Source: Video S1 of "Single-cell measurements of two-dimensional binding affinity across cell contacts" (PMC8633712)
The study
The authors measure how strongly receptors on single cells bind ligands on a flat artificial membrane, a supported lipid bilayer (SLB) on glass. Human Jurkat T cells expressing the rat CD48 mutant T92A settle on an SLB carrying its ligand, rat CD2, attached by a polyhistidine tag to nickel lipids. Imidazole competes with the tag for nickel and is used to lower the ligand density.

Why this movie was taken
The measurements use short imidazole treatments (about 30–60 s, then rinsing). This movie follows two cell-SLB contacts during a longer incubation. Only rat CD2, labelled with Alexa Fluor 647, is seen (grey, total internal reflection fluorescence); bright areas are where it accumulates under a cell. The cell bodies are not labelled. One panel; 1 min between images (some file frames are repeats); the time of imidazole addition relative to the first frame is not stated. Scale bar 8 µm.

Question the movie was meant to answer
What happens to the cell-SLB contacts and the ligand in them during prolonged imidazole incubation?

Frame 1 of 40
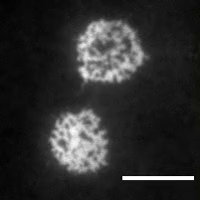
Each Jurkat cell is pressed against a fluid bilayer and held there by many weak bonds between CD48 T92A on its surface and rat CD2 in the bilayer. Free CD2 diffuses laterally, so molecules that bind receptors under a cell are retained and more diffuse in until binding and unbinding balance. The excess of CD2 in the contact therefore reports bound ligand, and comparing it with the free density outside gives the two-dimensional affinity. CD2 is itself held only by its histidine tag on nickel lipids. Imidazole competes for that nickel, so it should strip free ligand first and then draw down the bound pool as bonds open. The movie asks whether the contacts survive this.

Both cells now have well-established contacts, roughly 6–7 µm across, with CD2 far denser beneath them than in the dim surrounding bilayer. Within each contact CD2 forms a mesh around submicron gaps, larger near the centre of the upper cell. Close apposition is probably patchy, with the ruffled membrane or bulky glycocalyx keeping some areas too far away to bind, as in other T cell contacts. A faint strand at the upper cell's edge may be a thin protrusion touching the bilayer. One frame cannot show whether imidazole is already acting.

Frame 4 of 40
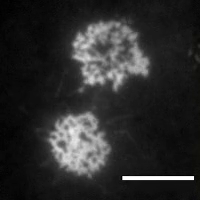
Both cells keep their adhesion over these few minutes, but the upper cell actively remodels its edge. It pushed a pointed protrusion from the corner where the faint strand lay and drew it back within a minute; a small CD2 spot then reappeared near the old tip, so part of the protrusion probably lifted off and touched down again. Meanwhile it advanced a broad lobe and a short finger elsewhere and lost contact along one flank, for a net gain of roughly a tenth in contact area. Actin-driven extension and retraction probably power this. CD2 fills each new lobe, so ligand is still available and CD48 still captures it.

The lower cell's gaps hardly move, and the upper cell's central gap also persists. Wild-type CD2–CD48 bonds are known to open within about a second, so a pattern lasting minutes probably reflects where the membranes lie close together, not individual long-lived bonds.

Faint strands now radiate around the lower cell, probably filopodia or retraction fibres binding CD2. Both contacts and the bilayer dimmed together by roughly a tenth or less in the first minute and then held steady, which looks like a change in illumination or exposure; no loss of ligand can yet be attributed to imidazole.

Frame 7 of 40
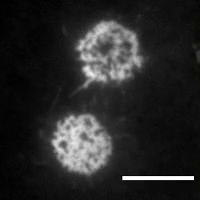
The upper cell is drawing its loose edges in while keeping its main adhesion. It withdraws the broad lobe and short finger it had just made, mostly in the last two minutes, and its flanks pull in to a smaller, rounder contact, about a sixth smaller in area. CD2 stays dense in what remains, strongest along the rim and at one corner, so the shrinkage looks like local retraction, probably by actomyosin, as membrane peels off and its bonds open. Much of it came while the bilayer was still as bright as before, so falling ligand need not be the cause.

In the last minute, however, the bilayer around the cells darkens by roughly a third while CD2 in the contacts falls only a few percent or less. This is the first sign that free CD2 may be leaving the bilayer, as expected when imidazole takes its nickel, although a shift in display black level could look similar.

From the bright corner, a CD2-lined stalk rejoins the isolated spot, then stretches into a long, thin taper. The earlier protrusion may therefore have partly lifted off rather than been fully withdrawn; CD2 reports adhesion, not the whole membrane.

The lower cell fills an edge notch and becomes rounder. Its main gaps persist, though some smaller ones shrink or shift, so close contact can still form there.

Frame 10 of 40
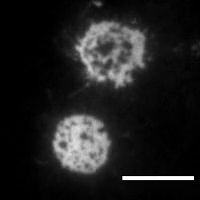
The upper cell is redistributing its adhesion rather than simply losing it. Its CD2-rich corner shrinks away in the last minute and that flank becomes smooth, while the opposite flank advances as a broad, CD2-filled lobe and a short finger grows from the edge between them. Such spreading, probably actin-driven, shows that CD48 can still find enough ligand to form new contact, and argues against a general collapse from ligand loss. The thin stalk fades progressively and separates from the main contact, leaving a faint trace, so its membrane is probably peeling off or its few bonds are no longer being replaced. The central gap persists and a second one enlarges nearby.

The lower cell keeps its two main gaps while its edge becomes smoother and many of the strands around it fade.

Free CD2 is now draining from the bilayer. The bilayer darkens every minute and, away from the cells, is almost black by the end, while CD2 inside the contacts falls by only a few percent. Imidazole removing unbound CD2 while rebinding holds the bound pool would give this. The contacts lose roughly as much signal in absolute terms as the bilayer does, which fits loss of free ligand everywhere, but a drifting display black level would look the same; a drop in illumination would have dimmed the contacts in proportion.

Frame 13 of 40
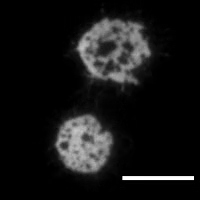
Free CD2 has now fallen below what the display can show, yet the bound pool largely holds. Away from the cells the bilayer reached black early in this interval, completing a decline that began several minutes before; in the last minute the remaining glow around the contacts and the isolated CD2 spots also vanish. CD2 in the contacts falls by only about a tenth over the same three minutes. Receptor binding can give such a lag: CD48 T92A holds CD2 tightly for this pair, with a two-dimensional Kd of about 6 molecules/µm² (PMC8896763), so many receptors can stay occupied while free ligand thins out. The gaps inside the contacts darken faster than the CD2 around them, as expected if they hold mostly unbound ligand, although the last image is also sharper, so refocusing could contribute to that final step.

Adhesion stays dynamic. The upper cell even enlarges its contact at first and pushes two CD2-lined fingers from its advancing flank over two minutes, then within a minute loses or absorbs most of both, leaving a broader corner and a short point. Its lower lobe becomes a sideways spur, and the opposite rim smooths. In the lower cell, a gap near the edge opens into a notch, probably where membrane peeled away, and the central gap enlarges. Fine strands around both cells suggest that thin protrusions still bind CD2.

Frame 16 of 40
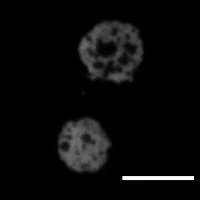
The bound CD2 pool is now draining, while both adhesions survive. CD2 signal in the contacts falls by nearly half over three minutes, slightly at first and then faster, and at a similar rate under both cells. This lag behind the loss of free CD2 fits imidazole first removing the free ligand that replenishes the bonds. Imidazole may also release tags from nickel while CD2 is still bound to CD48, breaking the bridge to the bilayer. Bleaching may add a little, but the contacts barely dimmed during the early minutes of the same imaging, so it is unlikely to be the main cause.

Ligand density falls more than contact area, which shrinks by about 15% in each cell, so the remaining bonds still hold most of the apposed membrane. The weakest attachments go first: the fine strands disappear, the upper cell's pointed corners and spur withdraw, and a CD2 spot that appears beside it where strands had been fades over the next two minutes. Its lower edge opens into a small notch, while the lower cell's old notch smooths away as that flank pulls in. The largest gaps stay in place, supporting a membrane-spacing pattern that outlasts much of the ligand.

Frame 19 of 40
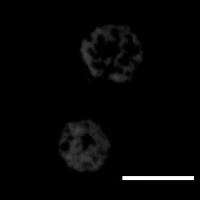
The contacts are now coming apart from within, as too few bonds remain to hold all the apposed membrane close. CD2 falls by roughly half again over three minutes, dropping each minute under both cells, yet the outer footprints shrink only slightly. The gaps grow instead. Under the upper cell, the central gap widens and joins its neighbours, and notches open through the rim, leaving a broken network of CD2 strands and patches. Under the lower cell, the central gap extends into a smaller one beside it, while the rest of the contact stays more continuous.

Bonds bordering a gap probably fail first because the membrane there is already bent away; with little free CD2 to rebind, glycocalyx repulsion and membrane fluctuations can widen the gap. The upper cell began with more gaps, which may explain its faster break-up. Some apparent widening could be dim CD2 falling below the display's black level, but the merging follows existing gaps.

The upper cell also withdraws its ragged lower corner, leaving a faint CD2 spot.

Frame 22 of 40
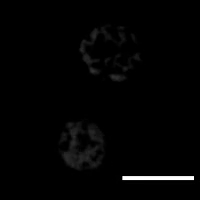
The upper cell's adhesion has broken into separate islands, as imidazole leaves too few CD2 bonds to hold a continuous sheet of membrane against the bilayer. Gaps cut through the rim and the network between them thins, starting on the flank already most perforated. The surviving patches, mostly along the old rim, keep almost the same positions, so the cell remains anchored without sliding or rounding up its contact. Bonds probably persist best in clusters, where each holds the membrane close enough for its neighbours to rebind.

The lower cell follows the same course a few minutes behind. Its central gap extends sideways, and a smaller gap near the edge, already faint before, enlarges toward it until only a dim strand lies between them and the rim outside is almost dark. On one flank another gap cuts off a small island of CD2. On the opposite flank gaps grow as that edge retracts about half a micron. The remaining CD2 keeps dimming under both cells, so some lost area, including the apparent break in the rim, may be sparse bonds below visibility rather than fully detached membrane.

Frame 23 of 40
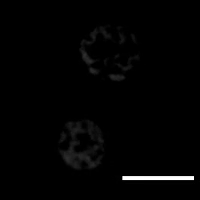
Both cells keep losing bound CD2, and what remains is increasingly confined to patches. Total CD2 signal falls by about a sixth in each contact in this one minute, a slower proportional loss than a few minutes ago. The bonds that are left may therefore be the harder ones to lose, probably because they sit in clusters where close membrane favours rebinding.

Under the lower cell, the central gap widens and erodes the strand beside it to a short spur, and the small flank island shrinks. A faint CD2 band now lies across the break in its rim, while the neighbouring lobe becomes dimmer and patchier. CD2 or membrane may have shifted locally, bringing some CD48 back within reach, but the band is close to the limit of visibility and seen at one time only, so it does not show that lasting contact was remade. The strand between that notch and the central gap was already there and hardly changes.

Under the upper cell, inner fragments and thin strands fade, but the larger rim patches persist and one lengthens along the rim. This supports bonds surviving best in clusters, with some exchange or membrane movement still reshaping them.

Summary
Two Jurkat cells adhere through many brief CD48 T92A–CD2 bonds, which hold mobile CD2 under each cell. Imidazole competes for the nickel that anchors CD2. Times assume 1 min per frame.

For the first 5 min both contacts (roughly 6–7 µm across) and the bilayer kept nearly steady CD2 signal. From about 6 min the bilayer darkened minute by minute, reaching the display's black level away from the cells by about 10 min, while bound CD2 fell only slightly; the upper cell still extended and withdrew lobes, fingers and a thin stalk, and the lower cell rounded its edge. From 12 to 15 min bound CD2 fell by nearly half, and by 18 min by about half again, with footprints shrinking much less. Existing gaps then widened and merged. By about 21 min the upper contact had become islands; the lower followed more slowly. After that the loss slowed, from total signal halving about every 2 min to about every 6–8 min, and the remaining patches shrank in place. In the last frame (40), the upper cell kept little more than one rim patch and the lower a dim, open network.

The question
During prolonged incubation the contacts lost CD2 and broke up from within, instead of simply shrinking inward or letting go all at once. Free ligand seemed to fall first (frames 6–11), bound ligand followed while most contact area survived (13–19), then gaps merged and the adhesion fragmented (19–23) and faded in place (to 40).

The movie shows this sequence clearly but answers the question only partly. The addition time is unstated, although the bilayer first darkens between frames 6 and 7, and no untreated contact is shown. Bleaching is unlikely to dominate, since the signal hardly fell over the preceding minutes if imaging was constant. The bilayer clips to black, so how much free CD2 remained is unknown, and a shift in black level cannot be excluded. Dim CD2 may also fall below visibility. The cell bodies are unlabelled, so complete detachment was not shown.

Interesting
1. Adhesion may have a threshold. CD2 density fell severalfold before the contacts fragmented, which suggests a minimum bond density for holding the membranes close. Moderately sure. Test: step the ligand density down, measure membrane spacing by interference reflection, and repeat with cells that have a trimmed glycocalyx.

2. Early gaps predicted later failure. The large gaps lasted for minutes and then grew, and the more perforated upper contact broke first. Similar gaps appear while contacts spread in another movie of this study, so gaps alone do not mean failure. Local membrane spacing, set by glycocalyx or cortex, may seed detachment. Fairly sure of the pattern, unsure of the cause, with only two cells. Test: image a membrane dye, glycocalyx and actin alongside CD2 in many contacts.

3. Islands persisted. Rim patches outlasted thin strands, stayed in place and lost CD2 more slowly than the intact contacts had. Clustered bonds may help neighbours rebind, or a fraction of CD2 may be held more firmly, on the bilayer or the cell. A break in the lower cell's rim faded in and out near the limit of visibility (frames 22–24), so regained contact is not established. Moderate confidence in the slowing, low in the cause. Test: image faster and with more sensitivity, track single CD2 molecules, and wash out imidazole to see whether islands regrow.

